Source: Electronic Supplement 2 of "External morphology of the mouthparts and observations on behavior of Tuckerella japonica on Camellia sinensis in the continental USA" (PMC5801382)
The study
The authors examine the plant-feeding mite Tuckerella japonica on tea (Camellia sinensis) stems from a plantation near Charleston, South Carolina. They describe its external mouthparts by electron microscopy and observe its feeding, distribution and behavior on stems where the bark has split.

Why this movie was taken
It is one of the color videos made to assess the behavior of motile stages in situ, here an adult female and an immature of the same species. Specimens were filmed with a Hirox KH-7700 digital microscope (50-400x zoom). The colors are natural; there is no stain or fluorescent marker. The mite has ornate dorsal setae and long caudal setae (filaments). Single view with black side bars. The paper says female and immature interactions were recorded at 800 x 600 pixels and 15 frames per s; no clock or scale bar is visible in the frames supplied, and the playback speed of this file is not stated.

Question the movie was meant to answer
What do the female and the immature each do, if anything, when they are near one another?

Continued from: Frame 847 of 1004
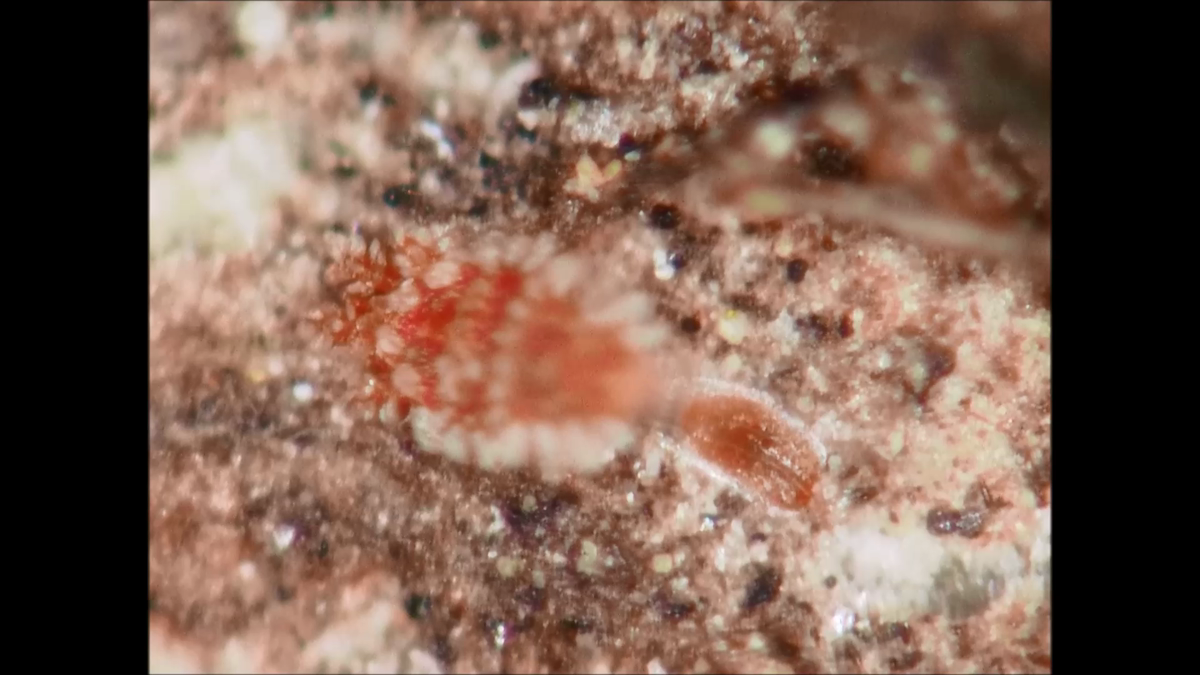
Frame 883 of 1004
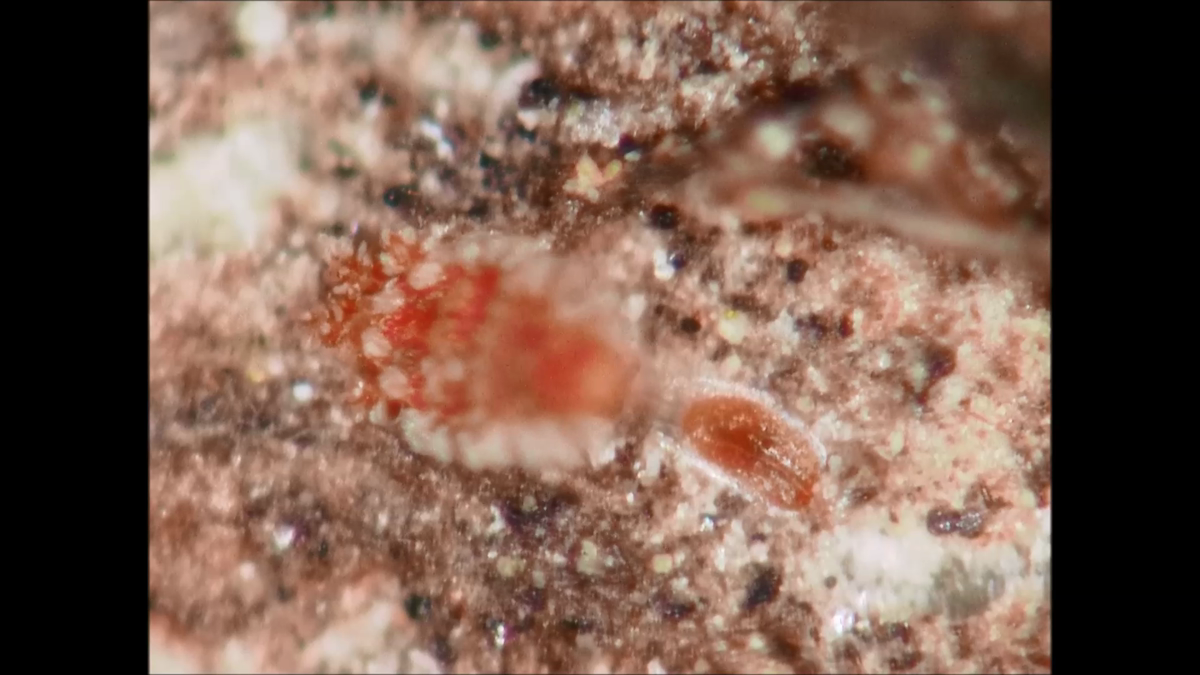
Once the front end of the egg is uncovered, the female starts to leave it. After holding her raised posture she moves off in the second half of the interval, her front plates gaining about 5% of body length and her rear nearly twice that. The trunk therefore looks shorter from above, as a steeper nose-down tilt would make it, with the hind legs probably stepping up beneath the raised body. The front appendages now move ahead too, so the forelegs are no longer just anchors for a pull.

The change from slow hauling to quicker steps fits an animal no longer tethered to an egg. A gap opens between her blurred rear and the egg, and faint grey filaments are starting to show in it. They could be strands of secretion drawn out as she parted from the egg, or fibres of the bark.

The egg stays where it was put. Its pale rim could be a film of cement spreading onto the bark, though nothing here tests that. No lash is visible, and the raised setae are too blurred to follow.

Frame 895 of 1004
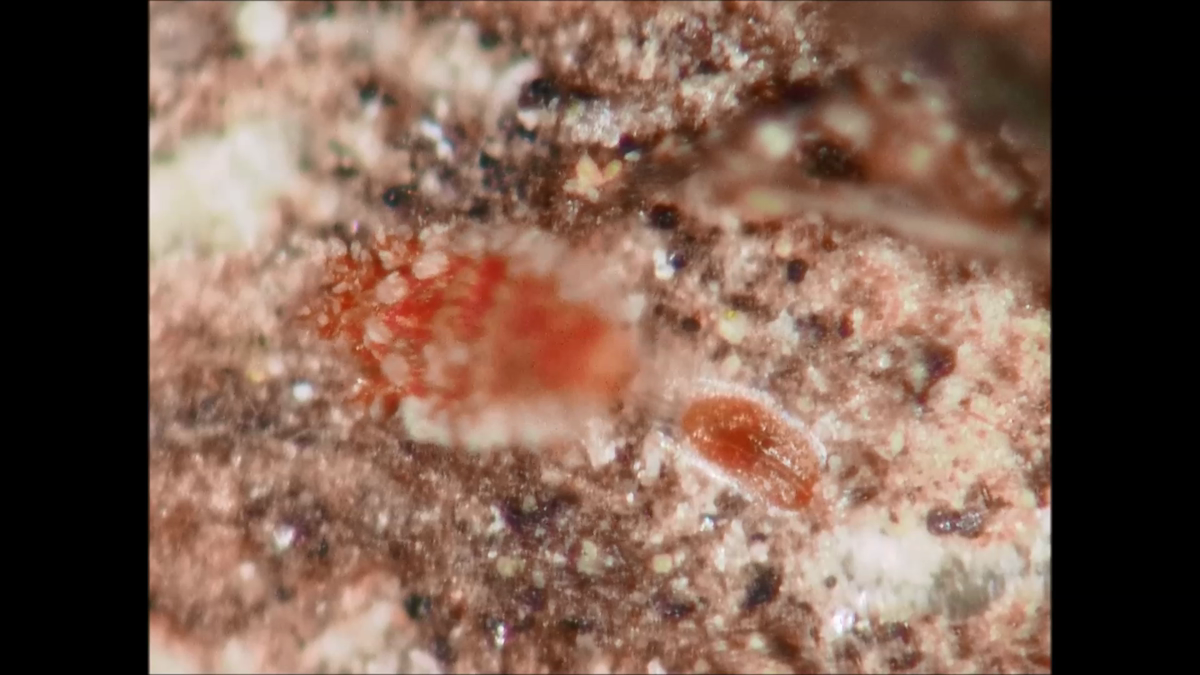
The female now swings her body toward her right instead of moving forward. Her right foreleg reaches out early, spreading pale setae beyond the head, and the trunk then follows sideways with almost no forward gain. Her tail end travels about 7% of body length, the front plates about 4%, so she is pivoting on her front feet as well as shifting. The hind body stays raised and blurred throughout.

Reaching with one foreleg and then bringing the body after it looks like the start of a walk along a new line. The swing carries her rear to one side of the egg's axis and widens the gap between them. It could be a plain change of footing on rough bark, but a female stepping aside from an egg would do the same.

At the end of the interval a small dark spot begins to show through the blurred edge of her rear, on the bark being uncovered by the swing. The egg stays still, and no lash or second mite can be seen.

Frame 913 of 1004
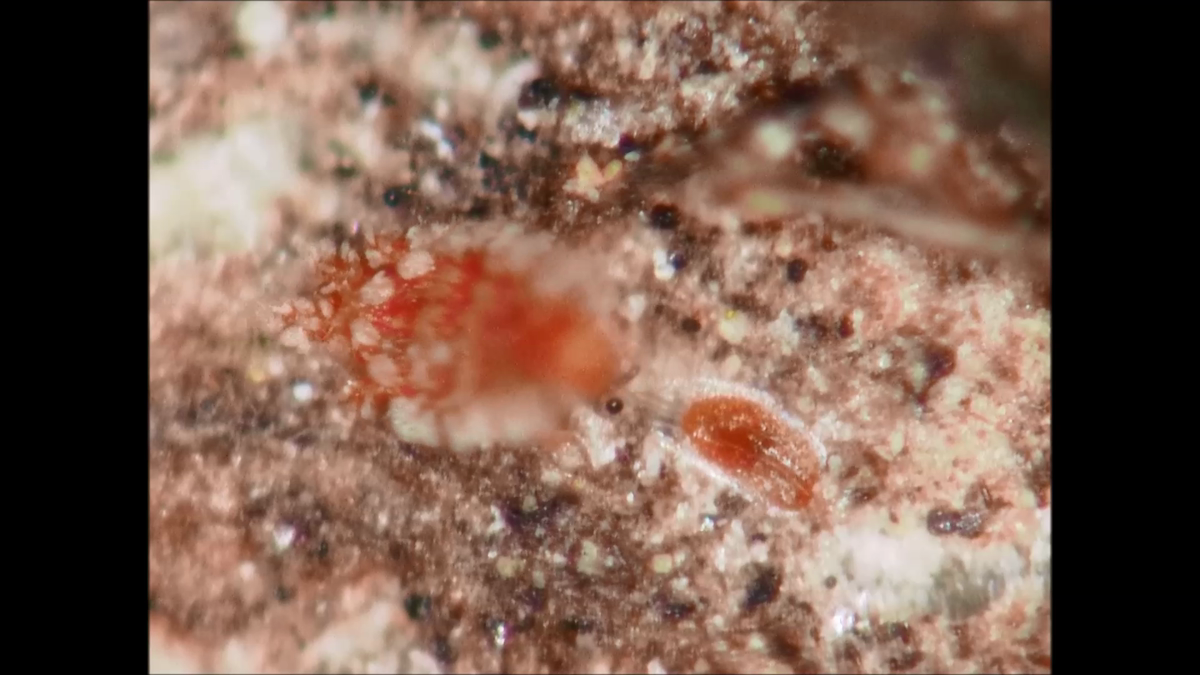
The female walks forward off the patch of bark where she laid, her front plates gaining about 5% of body length and her raised rear about 9%. Late on, her left foreleg reaches out with pale setae spread, the next foothold of a walk in which the front legs lead.

Her retreating rear uncovers a small, dark, glossy bead on the bark. It shows first through the blurred edge of her body and becomes sharp as that edge draws away, keeping its place all the while. It was therefore probably lying there already and was not dropped now. It could be an old faecal pellet, since related spider mites leave dark ones, or one of the dark granules that dot this bark. A fresh dropping cannot be excluded, because the anus is hidden.

The egg, close by, does not move. The grey filaments at its near end also stay on the bark as she leaves, so they are not her caudal setae. Those setae remain blurred beyond recognition, and no lash is visible.

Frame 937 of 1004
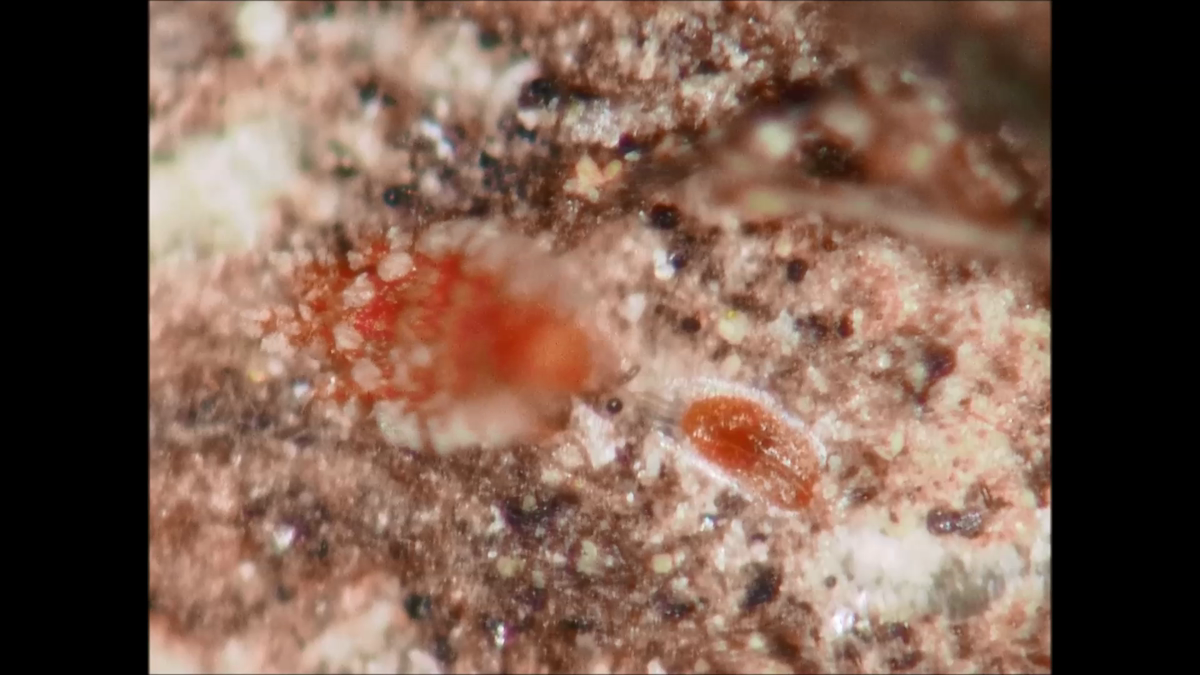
The female keeps walking away from her egg, with her forelegs apparently working in turn. The left foreleg reached out last time; early in this interval the right one spreads its pale setae ahead of the head, and her front plates then advance by about 6% of body length. Each new foothold probably takes load before the trunk moves. Her raised rear gains about 10%, so the trunk still looks shorter from above and the tilt is probably still increasing.

Her pace is now several times that of the early pulls, as would be expected if the egg no longer holds her. The lift outlasts her contact with the egg, so clearing the egg cannot be its whole purpose. She may be keeping her underside or the genital opening off the bark, or the front legs may be doing most of the walking.

The bead stays fixed as her rear draws away. The egg neither moves nor changes shape, and she does not turn back to touch it. No lash is visible.

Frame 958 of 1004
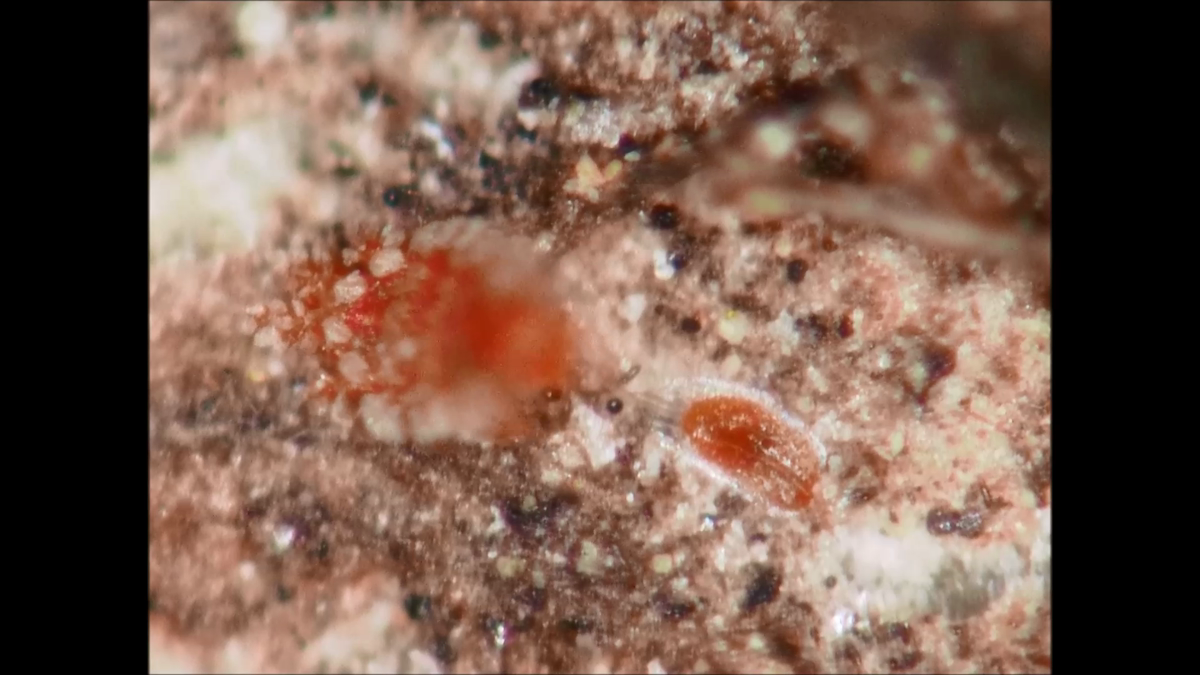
The female keeps walking away, and her rear gains more ground than her head. The front plates creep forward by about 4% of body length while the blurred rear closes in by roughly twice that, so the trunk looks foreshortened. The hind body has probably tilted more steeply, with the hind legs stepping up beneath it. An orange, segment-like part showing below the left rear margin may be one of those legs, though the blur prevents proof.

As the rear withdraws, a second dark, rounded bead emerges on the bark near the first and holds its place, so the mite is uncovering it and not producing it. Two beads where she had been sitting could be older droppings, but similar dark granules dot the bark.

The egg lies still behind her. She shows no sign of tending or covering it, and no lash is visible.

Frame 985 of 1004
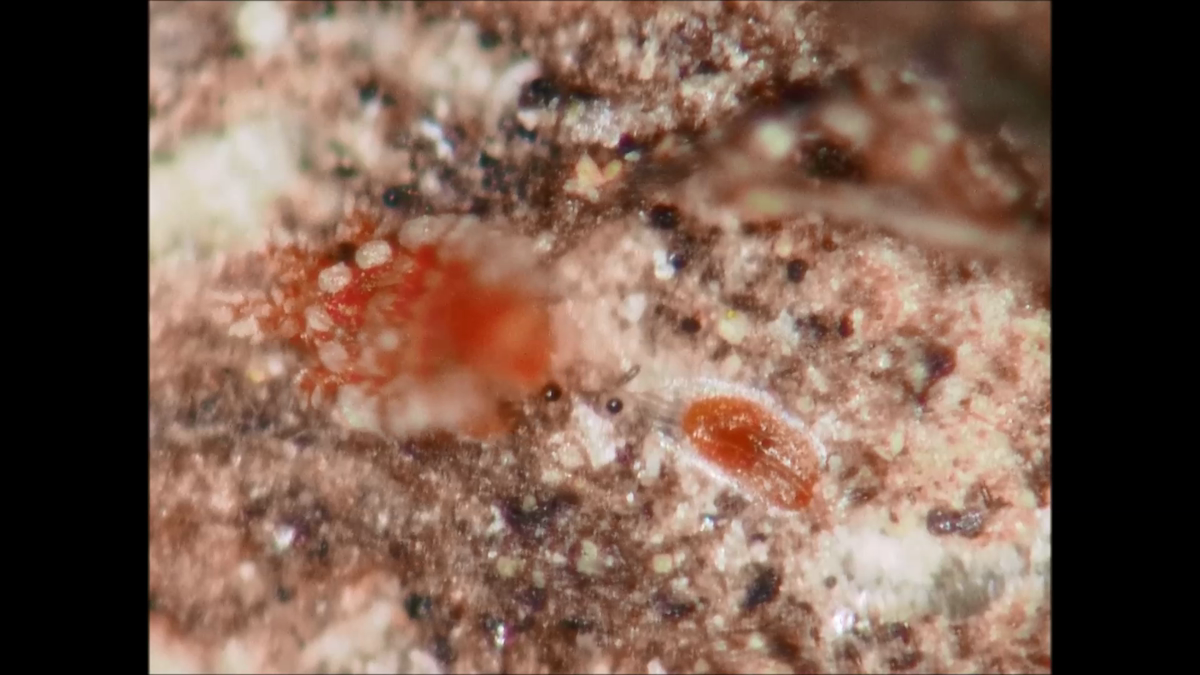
The female takes another slow step forward and slightly toward her right, still with her hind body held up. The front plates advance by about 6% of body length, with a slower spell partway, and the rear now gains about the same. The trunk has stopped shortening, so the tilt has probably reached its limit and she is simply carrying the raised posture along. With the final push, setae-bearing segments spread farther ahead of the head and beside its right front margin, probably forelegs reaching for new footholds while hidden hind legs help drive the body.

The second bead stays fixed as the rear clears it completely, which strengthens the view that it was already lying there.

The gap to the egg widens, and the egg does not move. Leaving it uncovered in the open is a plain departure, not a reaction to a neighbour, since no other mite is in view. No lash is visible.

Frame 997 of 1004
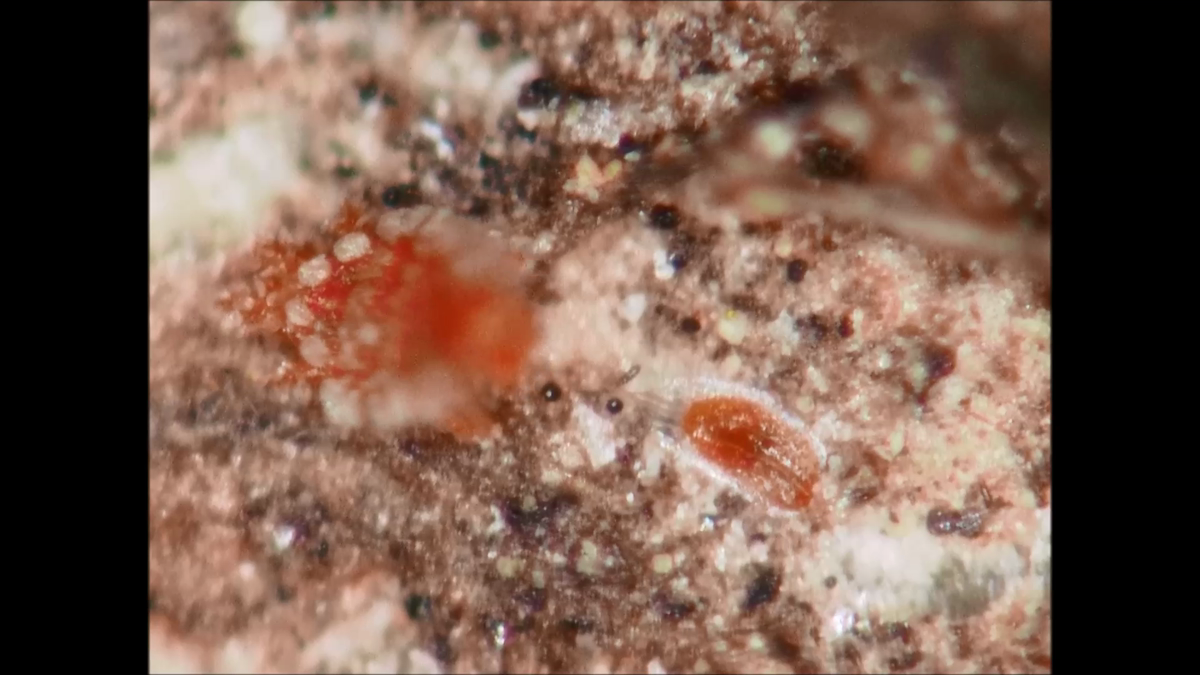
The female takes another step, with a left front limb seeming to lead and the trunk following. Setae-bearing segments on her left front margin swing forward, and the front plates then advance by about 7% of body length. That order fits a new foothold taking load before the other legs push.

The blurred rear gains about as much as the front, so her nose-down tilt is being held and is neither growing nor easing. Walking with the tail carried high keeps the long caudal setae clear of the bark, though whether that is its purpose cannot be told from above.

No lash is seen. The faint grey filaments at the near end of the egg stay put as she leaves, so they are not her tail. They could be strands of secretion left at laying, or bark fibres. The egg remains fixed in place.

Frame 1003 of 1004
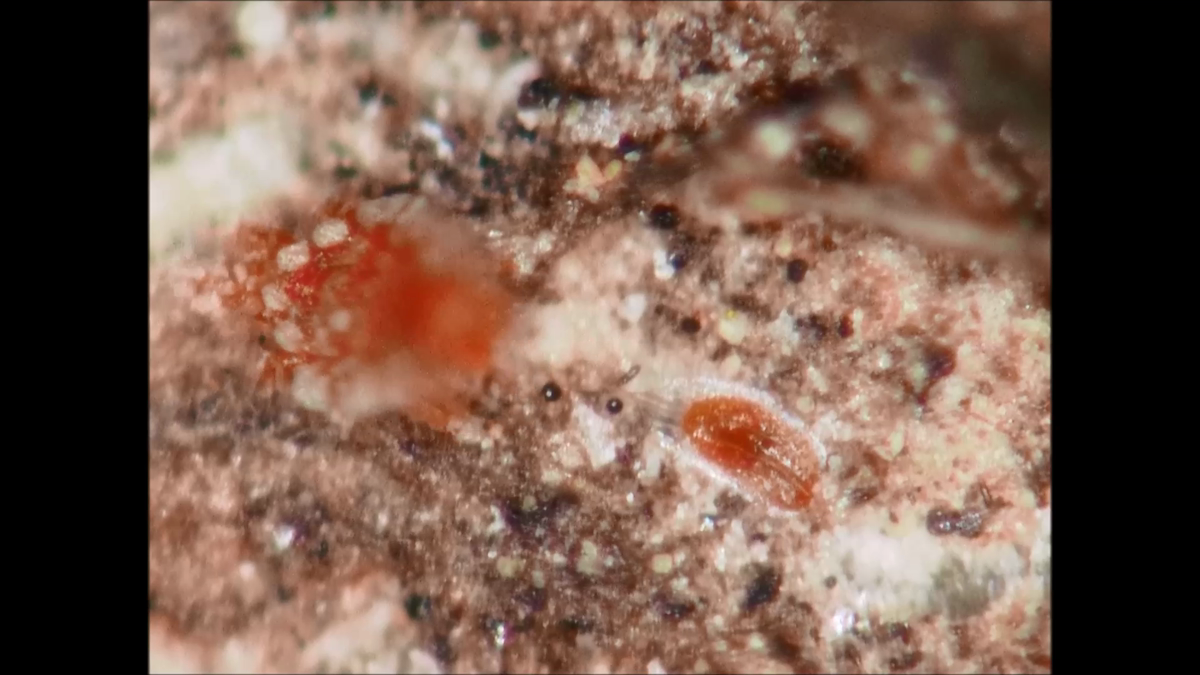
The female completes another reach-then-follow step and veers toward her right, in her longest advance for so few frames. A front limb extends first, spreading pale setae ahead of the head. The front plates then move about 10% of body length and the rear slightly more. An orange, leg-like part below the left rear margin keeps pace with the trunk, probably a hind leg being carried through its own step.

She has now moved well clear of the egg, and her hind body is still raised. The lift began while she was drawing off the egg and has persisted into free walking, so it is at least partly a walking posture, but its purpose is unresolved.

The egg stays fixed on the bark where it was laid, smooth and legless, and she leaves it without returning to it. No immature mite has appeared near her, and no lash is visible, so her departure is the end of egg laying and not an answer to a neighbour.

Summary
A female *Tuckerella japonica* draws away from her egg on tea bark and walks off. Times are frame numbers because playback speed is unknown. From frame 1 a smooth, reddish oval tip lies under her caudal setae. It stays fixed on the bark while she creeps forward, mostly pulling her trunk up to planted forelegs and resetting them when they are folded. She gains only about a quarter of her body length by 757. Her rear softens gradually, plainly by 661–757, and by 847 is tipped well up, as the front end of the egg is uncovered. From about 860 she moves several times faster, reaching with a foreleg and bringing her trunk after it, with her hind body still raised.

The egg is legless, glossy and roughly half her body length, and never moves. Two dark beads are uncovered by her retreating rear. They were probably on the bark already.

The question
This file does not show a female meeting an immature. The two supplementary captions appear to be exchanged. The companion file, captioned as egg laying, shows a female on the same bark, with a reddish tip at the same spot behind her. A small, leggy immature comes close beside her. She stays in place and repeatedly throws her caudal setae up out of view and brings them back, and the immature remains nearby. This fits the lashing response the question asks about, and the raised setae expose a glossy red surface at her rear, probably the egg already emerging.

Here no second mite appears, and her caudal setae are not seen to lash. After about 847 they are too blurred to follow, so a late lash cannot be excluded.

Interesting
1. The slow pulls over gripping forelegs (1–757) suggest that the female uses the bark's hold on the egg to draw it out. I am fairly confident that this is egg laying, but the genital opening is hidden, so she could be leaving an egg just laid. Filming from below through a clear surface would settle it.

2. Her pace rises sharply only after the egg is uncovered and her rear lifted (757–883). This probably marks release of the egg, with moderate confidence. Side-view films that show the last contact, compared with walking females that are not laying, would test it.

3. In the companion film she lashes with an immature close by while the egg seems partly out. She may be guarding a moment when she cannot easily leave. I have low confidence, since one female is too few. Comparing lash rates in laying and resting females approached by immatures would test it.

